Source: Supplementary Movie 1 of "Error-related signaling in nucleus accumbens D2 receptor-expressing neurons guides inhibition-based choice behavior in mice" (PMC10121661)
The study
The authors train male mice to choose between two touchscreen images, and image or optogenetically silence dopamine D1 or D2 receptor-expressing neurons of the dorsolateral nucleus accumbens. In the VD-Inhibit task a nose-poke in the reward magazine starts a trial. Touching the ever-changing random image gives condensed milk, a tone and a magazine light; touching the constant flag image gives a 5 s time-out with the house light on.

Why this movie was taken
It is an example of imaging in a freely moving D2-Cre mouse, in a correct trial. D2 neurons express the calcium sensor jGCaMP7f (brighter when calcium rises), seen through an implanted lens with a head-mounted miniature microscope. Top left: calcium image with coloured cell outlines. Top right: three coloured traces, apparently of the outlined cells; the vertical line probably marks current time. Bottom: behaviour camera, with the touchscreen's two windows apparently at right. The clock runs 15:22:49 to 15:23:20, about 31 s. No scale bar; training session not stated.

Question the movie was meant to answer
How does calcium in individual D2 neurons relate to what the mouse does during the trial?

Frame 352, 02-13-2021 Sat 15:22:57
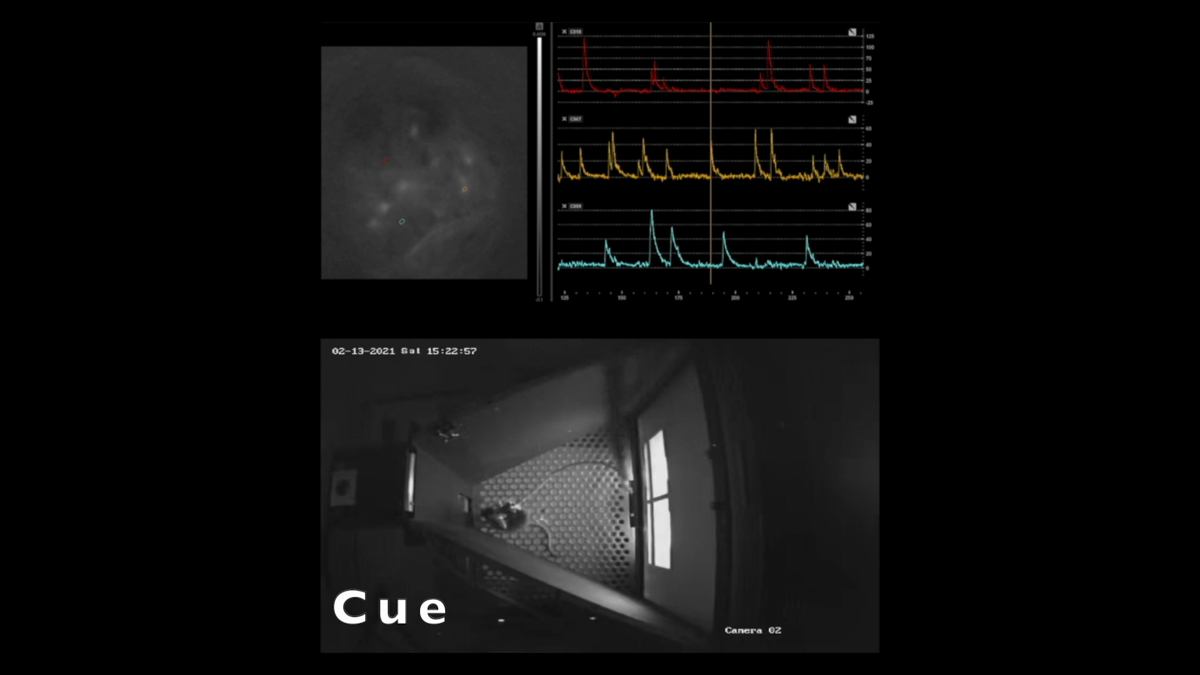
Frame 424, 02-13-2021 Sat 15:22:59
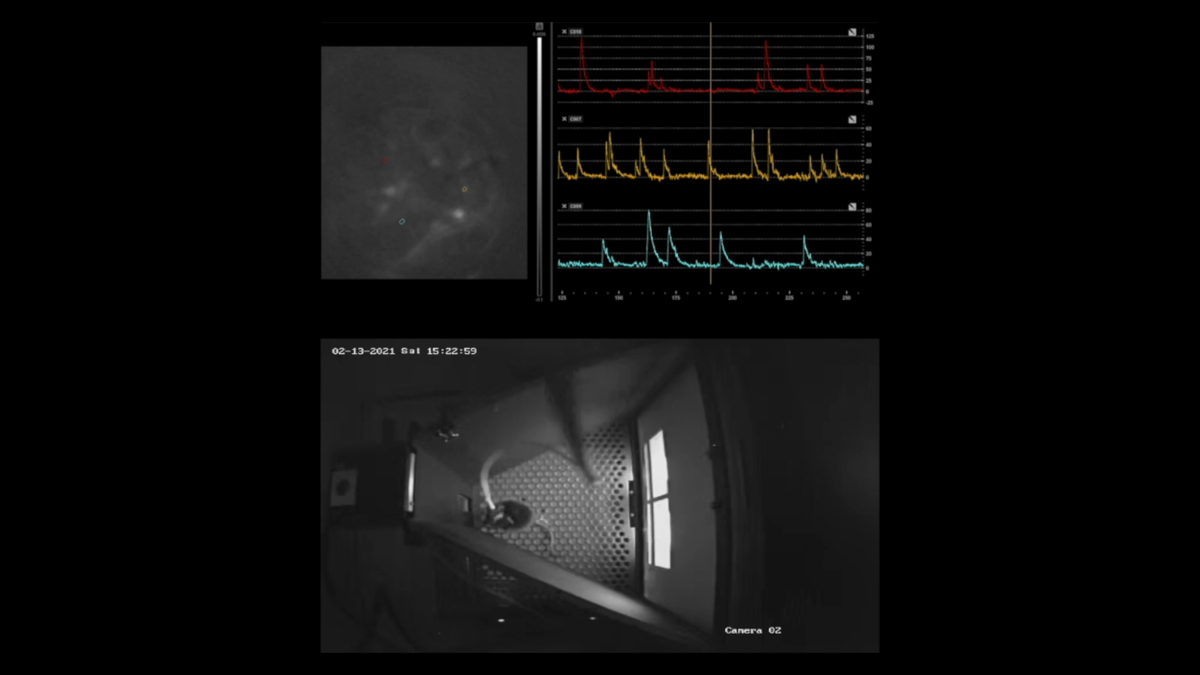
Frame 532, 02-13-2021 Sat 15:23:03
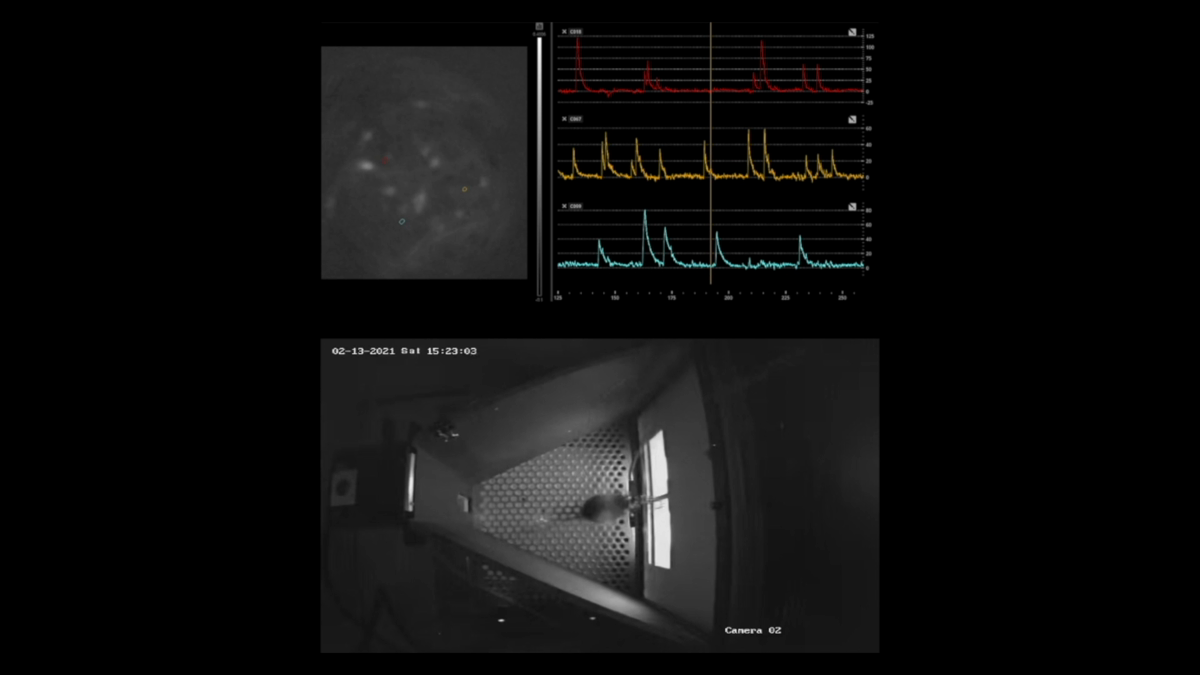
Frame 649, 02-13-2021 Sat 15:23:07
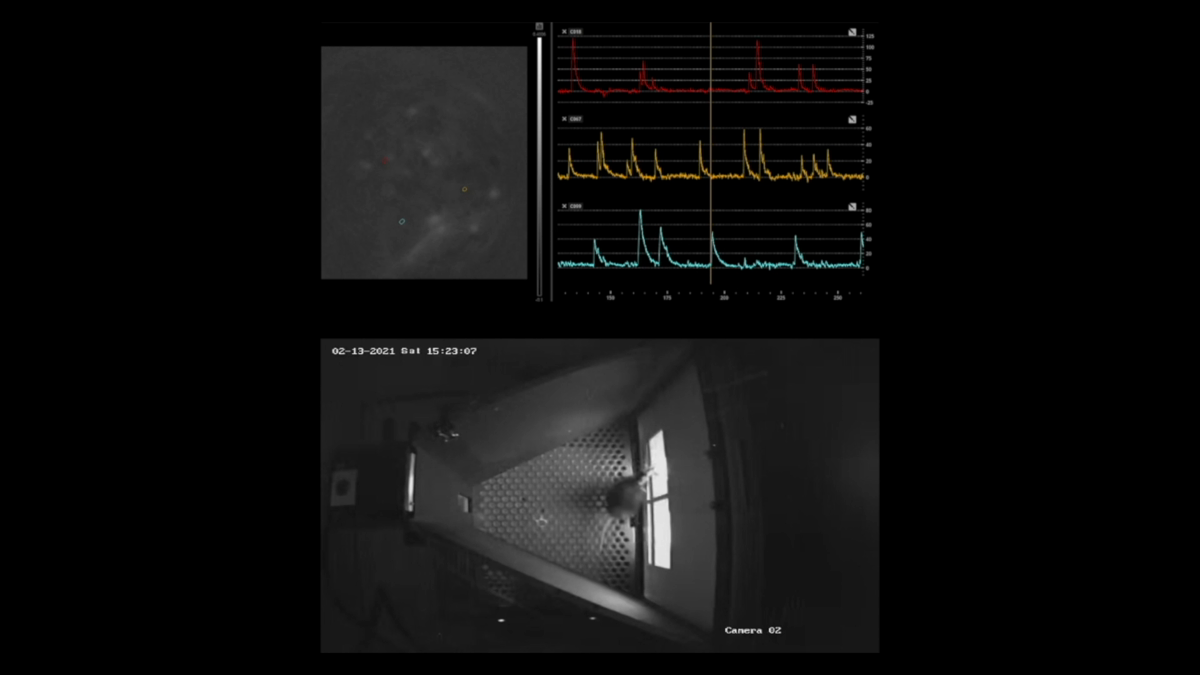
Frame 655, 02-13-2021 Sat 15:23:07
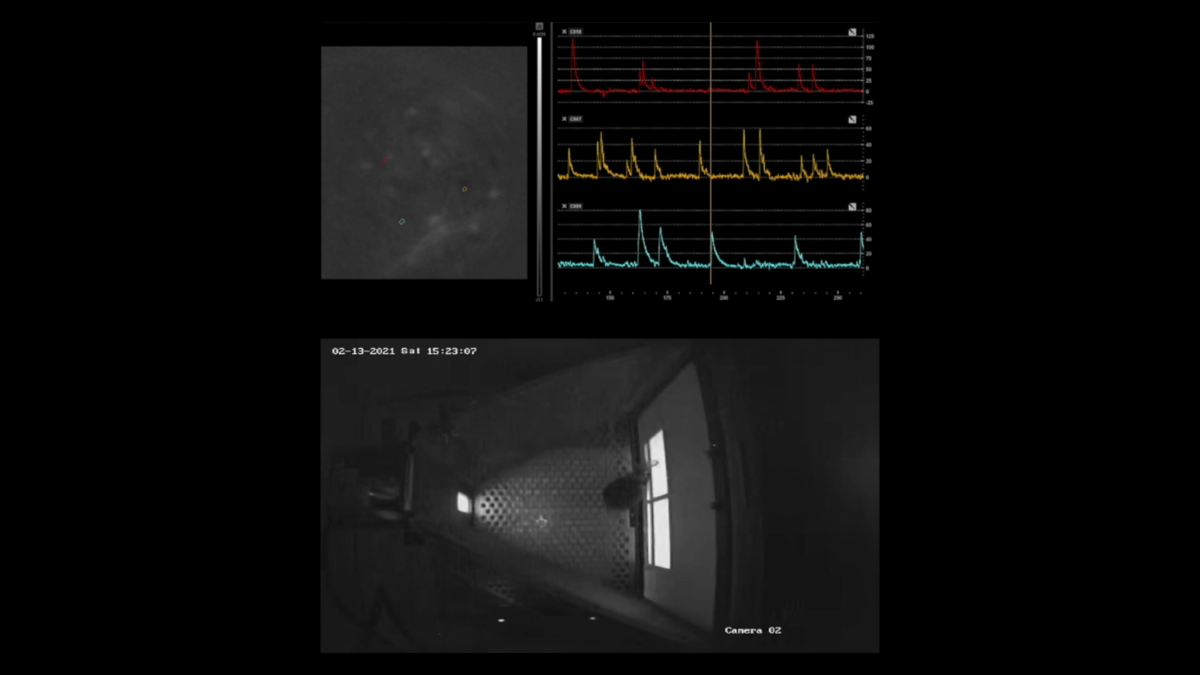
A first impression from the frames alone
Two conspicuous grouped D2 bursts fall in pauses before large reversals of direction. Seen: about ten cells, including the second outlined neuron, brighten nearly together around frames 352-362 while the mouse is almost still outside the magazine. The turn to the screen comes about 2.5 s later. A second scattered burst, including the third neuron, peaks around frame 684 while the mouse stands beside the screen, about 1 s before it turns back. Some cells also start to glow in the pause before the run (about 469-496). The notes treat these as cue and outcome events, but what they share is a pause before leaving one place for another. Established: striatal D2 neurons have been linked to holding back or stopping action. Inference: the bursts may mark a hold or switch state rather than the cue or the reward signal. Stillness alone cannot be the trigger, because the cells are quiet when the mouse is still at the magazine.

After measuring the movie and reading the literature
Same brain cells fire before leaving, two trials
In one mouse, about ten accumbens D2 neurons lit up while it sat nearly still by the food port before turning to the screen, and seven of them did so again in the next filmed trial, but none joined the later burst after the screen touch, so one shared "pause before leaving" signal is not supported.

Two things could not be tested: whether this holds beyond two filmed trials of one mouse, and whether the cells respond to pauses or turns outside trials. No cause is shown.

The first reader saw two D2 bursts, each in a pause before the mouse leaves a place, and proposed a shared hold or switch state. The first burst is solid: 10 of 70 cells rise together at frames 345-357 while the mouse sits almost still, head tipped up, outside the magazine, about 2.8 s before it turns. The second is smaller and staggered: 4 of 70 cells rise after the touch, before the run back. Neither is alone; activity also peaks during the turn, the standing pause, the run and the move along the screen, and is highest in the run.

If one group of cells marked one state, the bursts should share members. They share none, at four thresholds and with two ways of defining cells. The first burst does return in the error trial, where 7 of its 10 cells fire as the mouse sits in the same place before turning. Spatially rotated maps never matched so well, though the windows were chosen after looking.

Several measurements count against a neat story. Seven of the same ten cells also join the large burst around house-light offset after the error, and two rise near image onset in that trial. A second wave during the same sit shares only 3 of 11. At five turns at most one of the ten rises, so they do not mark turning itself. Delay from image onset is 2.3 then 3.5 s, and to the turn 2.8 then about 2.3 s; two trials cannot tell these apart.

Timing is also uncertain. Fig. 2d appears to plot these trials with calcium 1.3-1.8 s later relative to the response (by eye), which would put both bursts at departure and help the first reader's timing, though not the shared cells. The calcium and camera clocks differ by about 5.4 s between trials.

The paper reports task-window averages (Figs 3, 5), and one example neuron fires after most correct touches (S4b), an ordinary account of the second burst. The first burst falls between its Cue windows. These trials, about 12.5 s to touch, are far slower than the usual 2 s. Behaviour coding by dorsal striatal indirect-pathway cells, head-up included, is known (PMC10435545). What remains is modest: a D2 group recurring between magazine exit and turn, in two trials of one mouse.

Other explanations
1. One hold/switch state shared by both bursts (first reader): about 10%. For: both bursts precede a departure by 1-3 s; the Fig. 2d timing would tighten this. Against: 0 shared cells; population peaks also in the turn and run. A population code carried by different cells is not excluded.
2. Cue and outcome events as labelled: about 25%. For: bursts lie between image and touch and after touch; S4b shows a neuron (class not stated) firing about 1-3 s after most correct responses, which suits the post-touch burst. Against, first burst only: latency 2.3 then 3.5 s.
3. A specific action such as grooming, chewing or looking up: about 13%. For: hunched, head-up posture. Against: paws and mouth not visible; the burst decays while the posture is held.
4. Image artefact: about 2%. Against: discrete cells, shift under 1 px.

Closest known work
PMC10435545 (opened, passages) is the nearest. Same: calcium imaging of striatal indirect-pathway neurons coding freely made behaviours, with head-up, grooming and turning classified. Differs: dorsal striatum, open field, many mice; activation of indirect-pathway cells was less consistent than that of direct-pathway cells for most behaviours. Left as new: a nucleus accumbens D2 group recurring between magazine exit and the turn to a choice screen, in two trials of one mouse.
PMC10121661 (opened): source paper, task-window averages.
Not opened, abstracts or openings only: PMC9980072 (striatal ensembles and grooming), PMC11057506 (striatal collective representations of actions), PMC12844889 (co-activity of nearby projection neurons).

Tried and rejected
A turning signal: at most 1 of 10 first-burst cells rises at any of five turns. Panel jitter against mouse motion as a timing check: lags of about -1 s and +8 s, inconsistent and confounded by lighting and cable; it neither validates nor refutes the alignment. Activity against motion likewise peaked at different lags (about -1.5 s and +5 s). Corner brightness as a light-leak mark: dominated by normalisation. A 5 s misalignment of one movie: the similar Fig. 2d offset in both trials makes a gap in the calcium time base likelier, but this is inferred. Arena-wide motion energy: contaminated by cable and exposure.

